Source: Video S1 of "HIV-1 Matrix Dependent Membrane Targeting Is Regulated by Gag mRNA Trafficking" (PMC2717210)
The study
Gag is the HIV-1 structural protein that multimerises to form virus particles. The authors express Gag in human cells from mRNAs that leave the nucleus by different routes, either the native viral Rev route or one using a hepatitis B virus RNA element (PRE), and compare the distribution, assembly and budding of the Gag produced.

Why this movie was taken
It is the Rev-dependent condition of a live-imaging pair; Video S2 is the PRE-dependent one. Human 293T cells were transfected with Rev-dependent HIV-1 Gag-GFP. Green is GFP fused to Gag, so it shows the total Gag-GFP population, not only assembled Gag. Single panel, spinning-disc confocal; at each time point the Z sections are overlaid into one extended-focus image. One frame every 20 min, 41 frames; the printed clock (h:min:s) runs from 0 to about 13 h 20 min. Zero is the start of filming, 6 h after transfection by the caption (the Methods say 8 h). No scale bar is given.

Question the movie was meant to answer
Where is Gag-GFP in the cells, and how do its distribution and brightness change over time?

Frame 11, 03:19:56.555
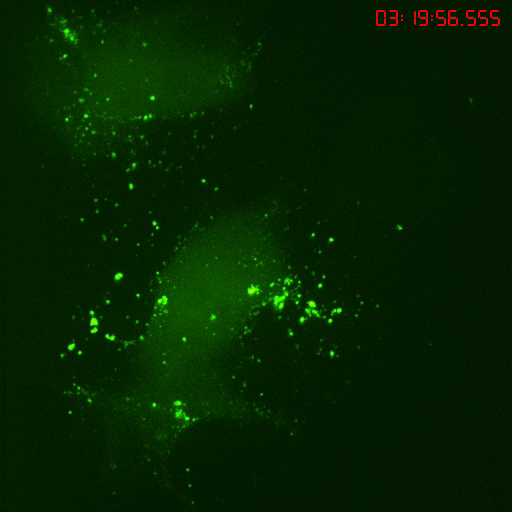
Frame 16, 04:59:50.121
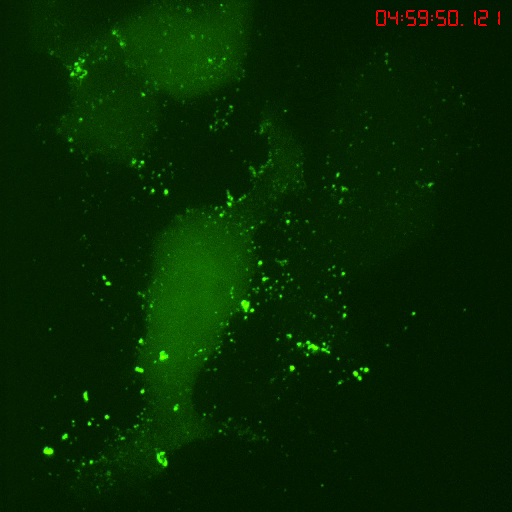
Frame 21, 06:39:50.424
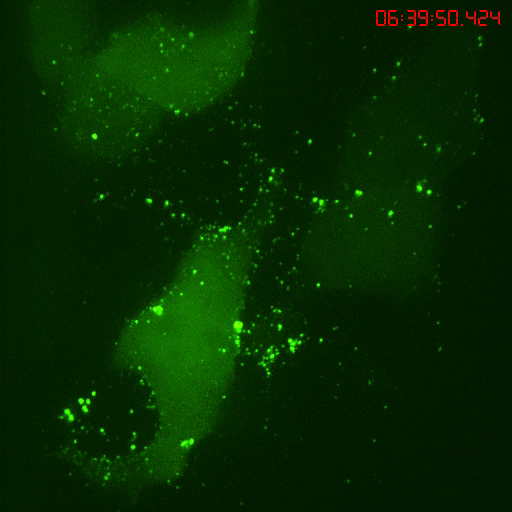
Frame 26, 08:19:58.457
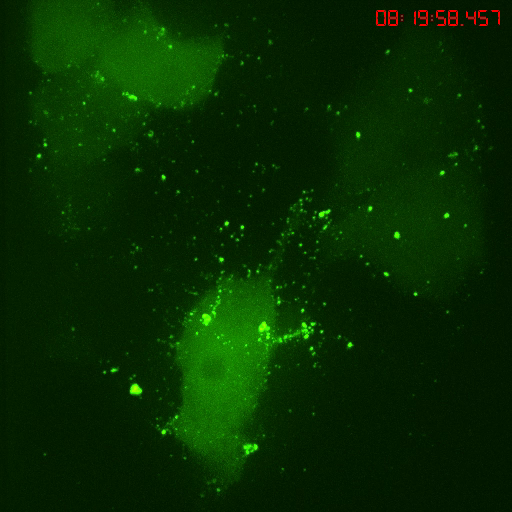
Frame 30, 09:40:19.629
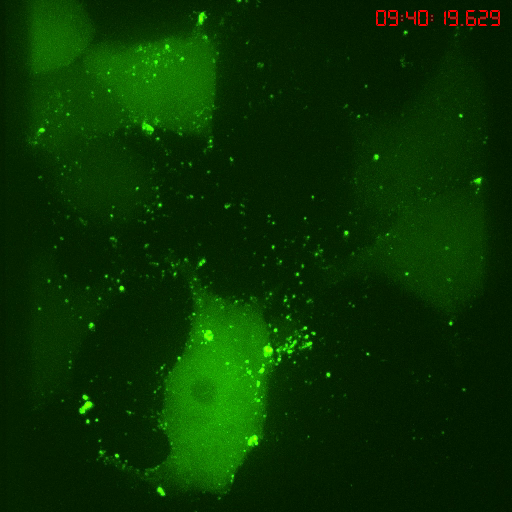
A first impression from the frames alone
Puncta are most numerous over the dimmest cell, then thin out as its soluble Gag rises. Seen: by about 4 h 20 to 6 h many small puncta lie over a cell whose diffuse Gag is barely above background. From about 8 h to 9 h 40 its two bodies are clearly brighter but carry fewer, mostly larger puncta. By contrast, the neighbouring cell at 0 h had visible diffuse Gag and no resolvable puncta. Known: Gag assembly is expected to increase with cytosolic Gag. Inference: many early puncta on this cell may be particles or membrane acquired from the central cell rather than its own assembly, and later coalesced, were taken up or were shed. Local assembly with a very low threshold, or a focus shift, is also possible.

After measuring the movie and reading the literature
Viral specks appear in newly expressing dim cells
In one pair of faint cells, specks of the HIV protein Gag appeared as the cells' own Gag signal appeared, which most likely means the cells assemble Gag themselves, as the paper already reports; why the specks later became somewhat fewer is not settled.

The test that would settle where the specks come from, two colours, cannot be run on this file. Two further checks went against parts of my reading: specks are not clustered beyond chance, and off-cell specks brightened over the same period as those on the cells.

What is seen concerns one pair of cells to the right of the bright central cell. Their footprint is empty through frame 8 and holds 1-4 specks in frames 9-12, while shed specks already reach an off-cell area. As the cells' own diffuse signal emerges, specks go 8, 11, 22, 30, 48 in frames 13-17, against 9-12 in the off-cell box. The near side leads in frames 13, 15 and 17, but an equal-area split is about even in frames 16-19. The specks are therefore few when the pair is dimmest and peak when its diffuse signal has about doubled. The first reader's 'most numerous over the dimmest cell' needs that correction.

The inference is that the pair has just switched on and assembles Gag locally, about 80% likely, with some acquisition from the central cell not excluded. Top-left cell: same early rise, 1 of 1. Video S2: one newly lit area has 0 specks at diffuse 11 and 3 at 24, so dim Gag alone does not produce them; but that movie has no strongly shedding neighbour early and does not test transfer.

The thinning is modest. Specks above amplitude 8 go from 52 at frame 17 to 27-47 in frames 25-30; at a lower cut the change is slight. Most late specks are not larger: only the brightest tail grows, and briefly. Masking is excluded by implants. Merging looks plausible by eye in frames 17-24, but the clustering test does not support it and no fusion was tracked. Specks widen slightly as they dim, so a local focus or shape change is possible, and from frame 25 the field edge cuts the pair. Release or uptake is untested. I leave the cause open.

The source paper already reports early specks at very low Gag-GFP in 30 of 30 cells, on average 44 minutes after detection, and prints this pair in Fig. 1A. The nearest other paper opened, PMC2766258, finds accumulation within about an hour and an assembly rate independent of Gag concentration. What is left is a modest thinning in one pair, absent by frame 14 in the one other cell measured, and of unsettled cause: little novelty.

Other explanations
(a) Acquired from the central cell as the main source: about 10%. For: near-side lead in some early frames and again in frames 28-30 (35 v 20, 28 v 17, 31 v 20), with shed puncta nearby. Against: onset with the pair's own signal and near-equal filling by frames 16-19. The construct map shows deleted Env and 293T cells lack CD4 (established knowledge), so a classic virological synapse is not expected; uptake of a minority is not excluded.
(b) Both local assembly and acquisition in comparable parts: about 10%; not separable with one colour.
For the thinning: (c) local focus or shape change, about 20%: punctum width rises slightly while amplitude falls; the implant test does not address defocus. (d) Release or uptake, about 25%: flux falls from 62,193 to 34,226 in frames 24-29. (e) Drift out of the lit field, about 15% as main cause, contributing from frame 25. (f) Masking by brighter diffuse signal: under 5%.
(g) A lower threshold here than in the top-left cell: that cell has 0 puncta at diffuse 11.8 and 17 at 15.9 forty minutes later, the pair 59 at 11.8. One cell against one pair; blur of the top-left cell in frame 1 may add to it.

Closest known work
PMC2717210 (source, opened): same early puncta at low Gag-GFP; later decline not treated.
PMC2766258 (Ivanchenko 2009, passages read), nearest other paper: in HeLa, puncta accumulate within about an hour of the first sites, assembly rate is independent of Gag concentration, and some cells have bright cytosolic Gag for hours without puncta. Same: burst timing and weak link to cytosolic level. Differs: HeLa, 2-s frames, membrane later densely packed. Left as new: only a modest later thinning in one 293T pair, of unsettled cause.
PMC3386619 (review, passages read): no such decline in the passages read; cites Hogue 2011 on coalescence of membrane domains (reference title only).
PMC7351720 and PMC3185721 (abstracts only): CCDC8-driven Gag internalisation, and HIV transfer at the virological synapse; different conditions.
PMC1750931: not in the open collection.

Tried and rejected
Clustering of puncta as evidence for merging: came out negative. Gradual brightening as evidence for assembly: withdrawn, because off-cell puncta brightened too. Lower-left late cell as a replicate: automatic mask filled its box instead of the cell, and fixed boxes mix cells and debris, so it is not counted; by eye it carries few puncta while fairly dim, which warns against generalising. First pair mask included the central cell's process and was replaced. Masking rejected by implants. Frames are not repeated (mean change 3.9-9.6) and background does not fall; saturated pixels on the pair are at most 40. In Video S2, detections in very bright frames (29 on) are mostly faint and may be noise.

